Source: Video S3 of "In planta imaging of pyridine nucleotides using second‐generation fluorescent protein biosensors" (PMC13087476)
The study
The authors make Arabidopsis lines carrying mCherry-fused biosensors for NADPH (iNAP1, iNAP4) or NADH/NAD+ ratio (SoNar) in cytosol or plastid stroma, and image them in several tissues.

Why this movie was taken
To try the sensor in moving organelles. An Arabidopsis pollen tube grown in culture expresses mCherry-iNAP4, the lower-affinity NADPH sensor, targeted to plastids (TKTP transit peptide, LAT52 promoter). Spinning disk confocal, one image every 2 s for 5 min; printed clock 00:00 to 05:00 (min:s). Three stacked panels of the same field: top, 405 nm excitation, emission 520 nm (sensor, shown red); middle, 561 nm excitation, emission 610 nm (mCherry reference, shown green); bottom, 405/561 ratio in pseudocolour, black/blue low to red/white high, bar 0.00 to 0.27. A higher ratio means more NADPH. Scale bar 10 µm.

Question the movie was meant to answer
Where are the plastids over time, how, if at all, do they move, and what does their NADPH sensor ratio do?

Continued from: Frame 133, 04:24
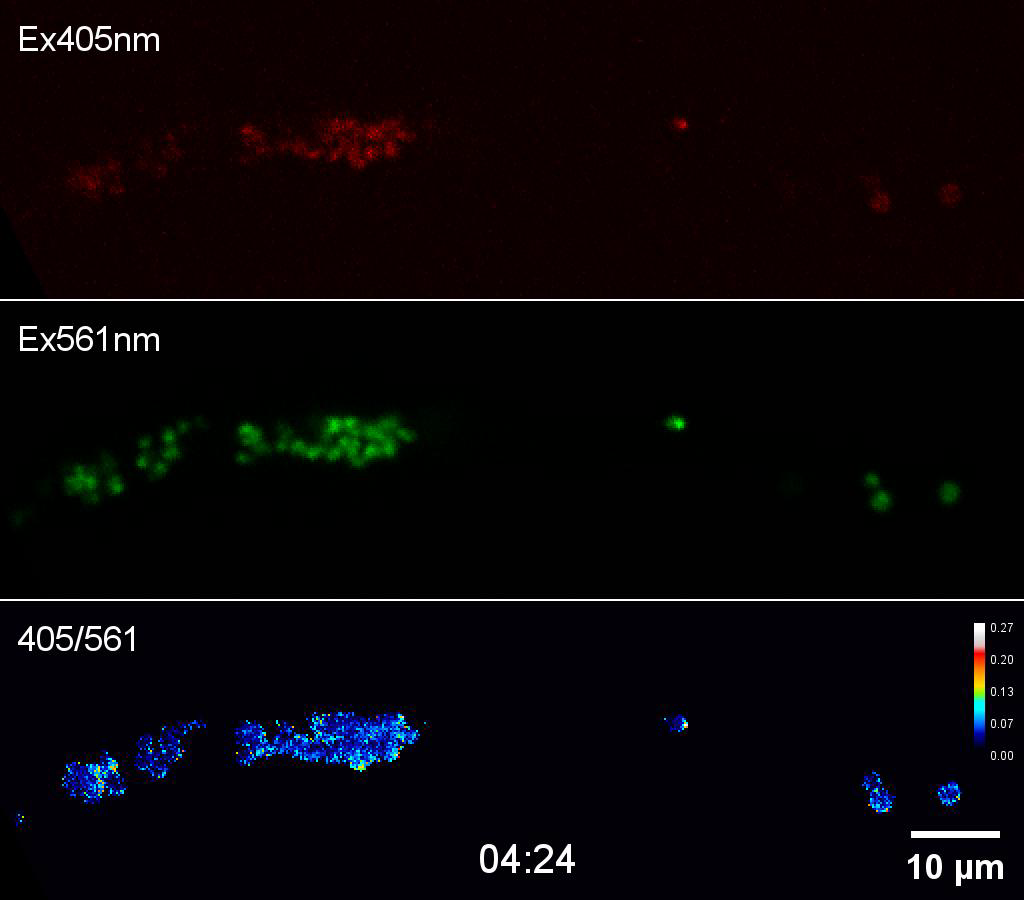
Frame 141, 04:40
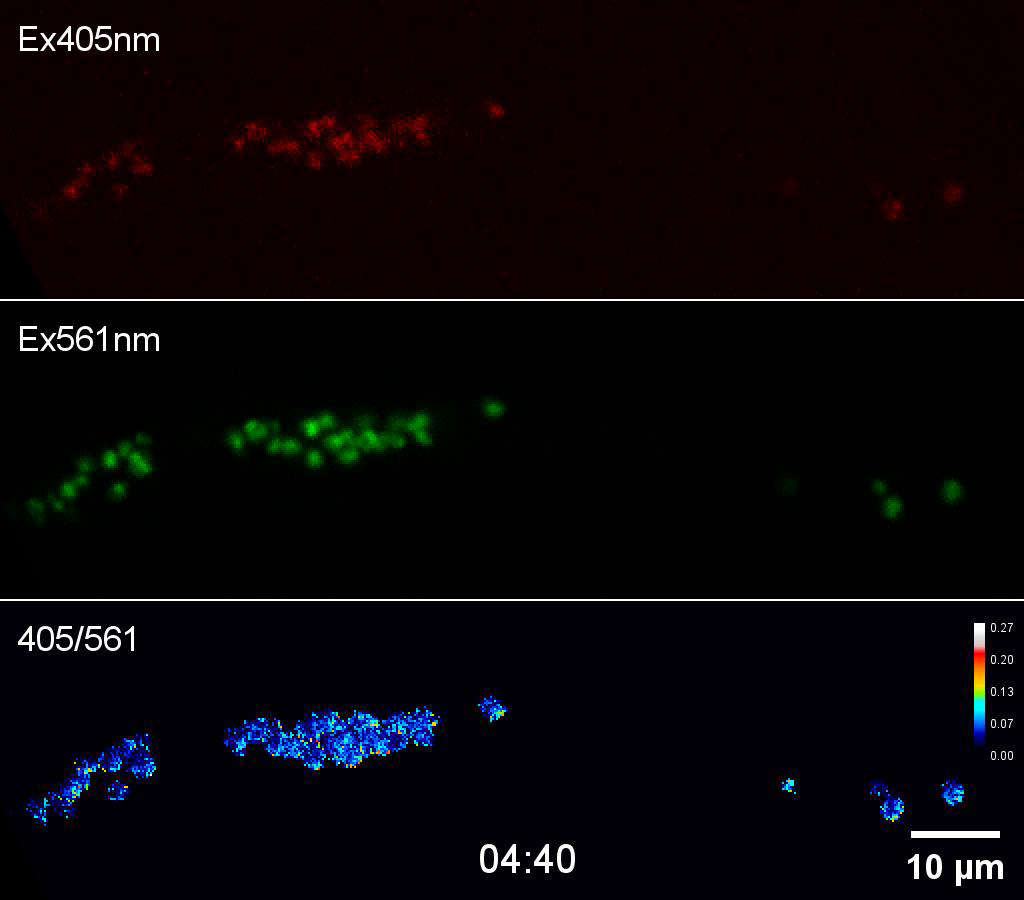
The plastids at the crowd's far end keep leaving, and the retreat now includes the subgroup that had lagged beside the compact mass. This subgroup moves about 3–4 µm away, catching up with the earlier departing cluster. That cluster loosens, and by 04:40 the two form one strung-out chain, with roughly 8 µm between it and the mass. One plastid separates sideways from the chain around 04:32–04:34. The mass itself lengthens only 1–2 µm at each end.

On the other side, the solitary plastid runs inward about 20 µm without stopping, at 1–1.6 µm/s, dimming and brightening as it probably crosses the focal plane. It ends about 7 µm short of the mass, while distal plastids shift about 1 µm or less. A fast runner and slow retreating neighbours moving the same way along the tube fit shared actin polarity with differing myosin engagement.

The iNAP4 ratio stays low. The higher patch on the departing cluster's trailing side lasts until 04:38 but fades as its plastids resolve, suggesting overlap, weak signal or motion rather than NADPH.

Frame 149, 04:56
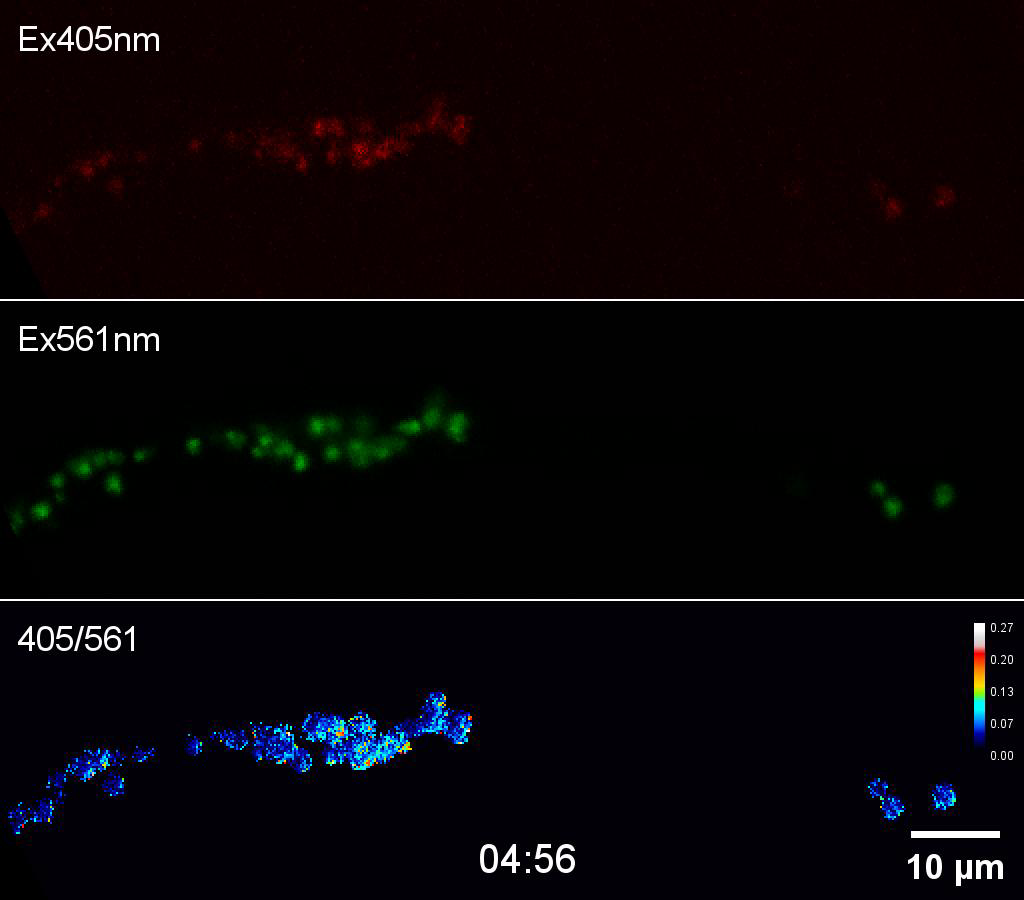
The mass is now being stretched from both ends, so plastids that had packed together part along the tube. At its far end, the edge plastid heads toward the retreating chain, creeping at first and then moving at about 0.4–0.5 µm/s after 04:50; after about 5 µm it stands alone in the gap. The chain itself moves roughly 2–3 µm farther away, leaving a small plastid at its rear.

At the other end, edge plastids move about 4 µm outward just as the solitary runner arrives, slowed to about 0.4 µm/s and dimmed, probably by leaving focus. They pass or overlap it side by side around 04:48–04:54. Such opposed movement within about 2 µm again suits myosin on oppositely oriented actin, not drift. Distal plastids barely move.

The iNAP4 ratio stays low in separated plastids. A modestly higher patch persists from 04:42 in the mass's blurred, crowded part; out-of-focus overlap or background is likelier, but a small local NADPH difference cannot be excluded.

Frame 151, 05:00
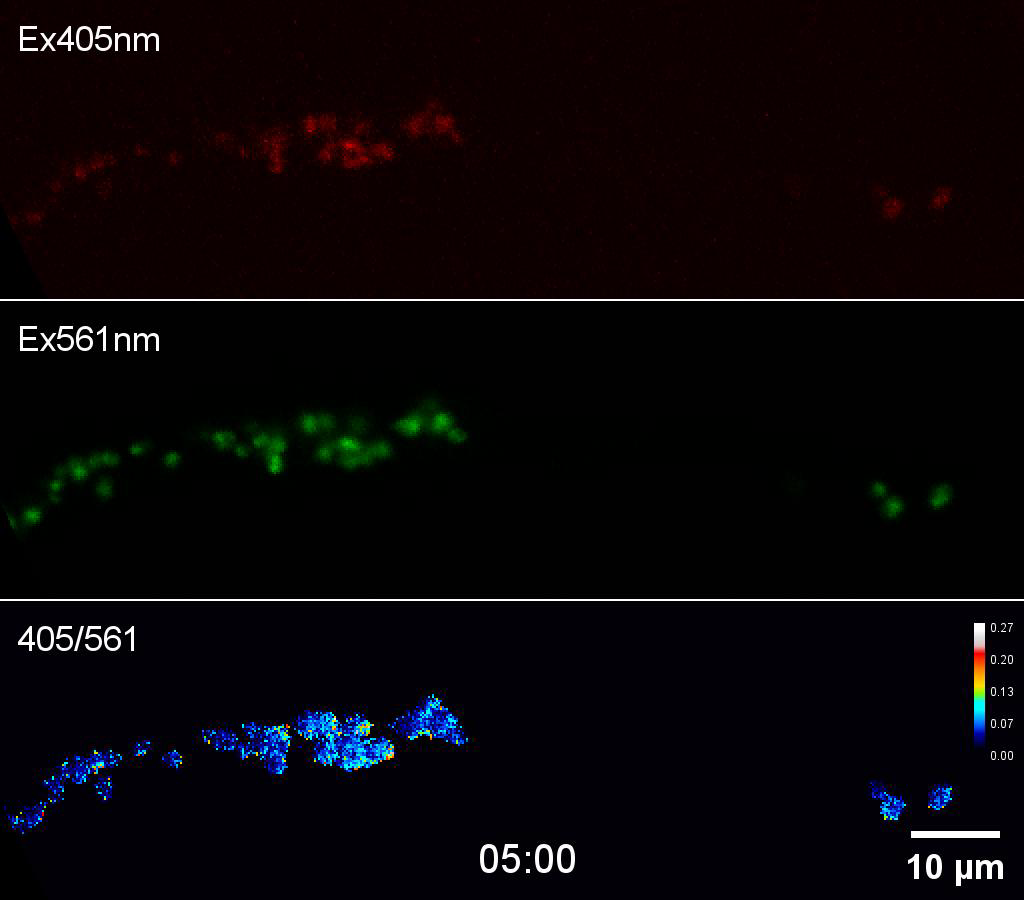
The mass keeps pulling apart, now into three subgroups, because its plastids move toward the chain at unequal rates. The solitary gap plastid advances about 2.5 µm at 0.6 µm/s, closing on the chain's nearly still rear member. Behind it, one plastid slides about 3 µm past slower neighbours, while the central plastids shift only about 1 µm. On the opposite side, a bright edge plastid turns inward by about 2 µm. The parked distal plastids hold still, so this is not drift.

Over five minutes, plastids gather, disperse, pause and reverse individually at up to about 3 µm/s. Myosin on oppositely oriented actin explains this best, but neither was labelled or perturbed, and the tip was never located.

The iNAP4 ratio stays mostly low, with no detectable NADPH change tied to speed, direction or crowding. The central patch remains modestly higher. Its plastids move too slowly for motion to explain it; a constant offset of about 0.2 µm between the two images, present in parked plastids too, sharpens its edge without accounting for all of it. The same stretch also read high earlier, so out-of-focus overlap or local background is likelier, but a small local difference stays unresolved.

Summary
A pollen tube must distribute its non-photosynthetic plastids along a long, growing cell. Each plastid here moves largely on its own, most likely pulled by myosin along actin, as lipid droplets are in these tubes [PMC10346980], though neither was labelled or perturbed. At 00:00 the plastids form a dense crowd, a smaller group and scattered singles. The smaller group and its followers stream toward the crowd and close the gap by 00:44. One plastid runs the other way at 00:44–00:50; from about 01:14 traffic runs both ways, and by 02:02 it is mostly away from the crowd. Between 02:34 and 03:30, plastids pass, pause, reverse and restart within micrometres of each other, at up to nearly 3 µm/s. By 03:44 many have packed into a mass, which loosens from 04:24 and pulls apart into three subgroups by 05:00. Parked plastids beside fast runners rule out stage drift. Throughout, plastids keep a mostly low iNAP4 ratio, with no shift that can be assigned to NADPH.

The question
Partly answered. Position and movement are clear: plastids gather in a changing crowd with scattered outliers (00:00, 03:44, 05:00), and they travel in stop-and-go, bidirectional runs (01:14–01:42, 03:02–03:30). The motor and track are inferred. Plastid paths run off both ends of the field, so the tip is probably outside it and direction relative to it is unknown.

Plastids show no detectable ratio change linked to speed, direction or crowding; about four fifths of values stay below 0.08. The average drifts up by 10–15% to about 03:10 and partly returns, and it is lower in plastids beyond the crowd's far end. The iNAP1 and SoNar movies vary similarly over time and along the field, so optics or bleaching could cause both. In this plastid iNAP4 line, losing NADP-malic enzyme 4 lowers NADPH mildly [PMC9763403], so the sensor can respond, but without calibration or a perturbation this movie gives no concentration and could miss a small change. Dim plastids are noisy, the two images are offset by about 0.2 µm, and a modestly higher patch at 04:42–05:00 remains unresolved.

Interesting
1. Temporary opposed lanes. Between about 03:04 and 03:26, inward runners keep about 2–5 µm to one flank of outward runners, within a path about 6–8 µm wide. But the outward pair at 01:46–02:02 used that flank, and the inward runner at 01:06–01:22 used the other. Actin bundles may regroup, or each flank may hold both polarities. Fairly sure of the reversal, less of its cause. Test: image Lifeact with plastids in three dimensions, then apply low-dose latrunculin B.

2. Preferred stopping places. Outward runners slow or stop beside parked plastids (02:50, 03:30), and the crowd persists in roughly the same stretch while members come and go. Tethers, actin tangles or obstruction could hold them; chance is possible. Low to moderate confidence. Test: map stops over longer movies with labelled actin, ER and vacuole, and in myosin XI mutants.

3. A higher-ratio patch in the mass from 04:42. It survives correction for the offset between images, yet the same stretch also read high earlier, so local background or out-of-focus overlap is likelier than NADPH. Low confidence. Test: simultaneous two-channel imaging, single-plastid tracking, an NADPH-insensitive control sensor and an oxidant challenge.

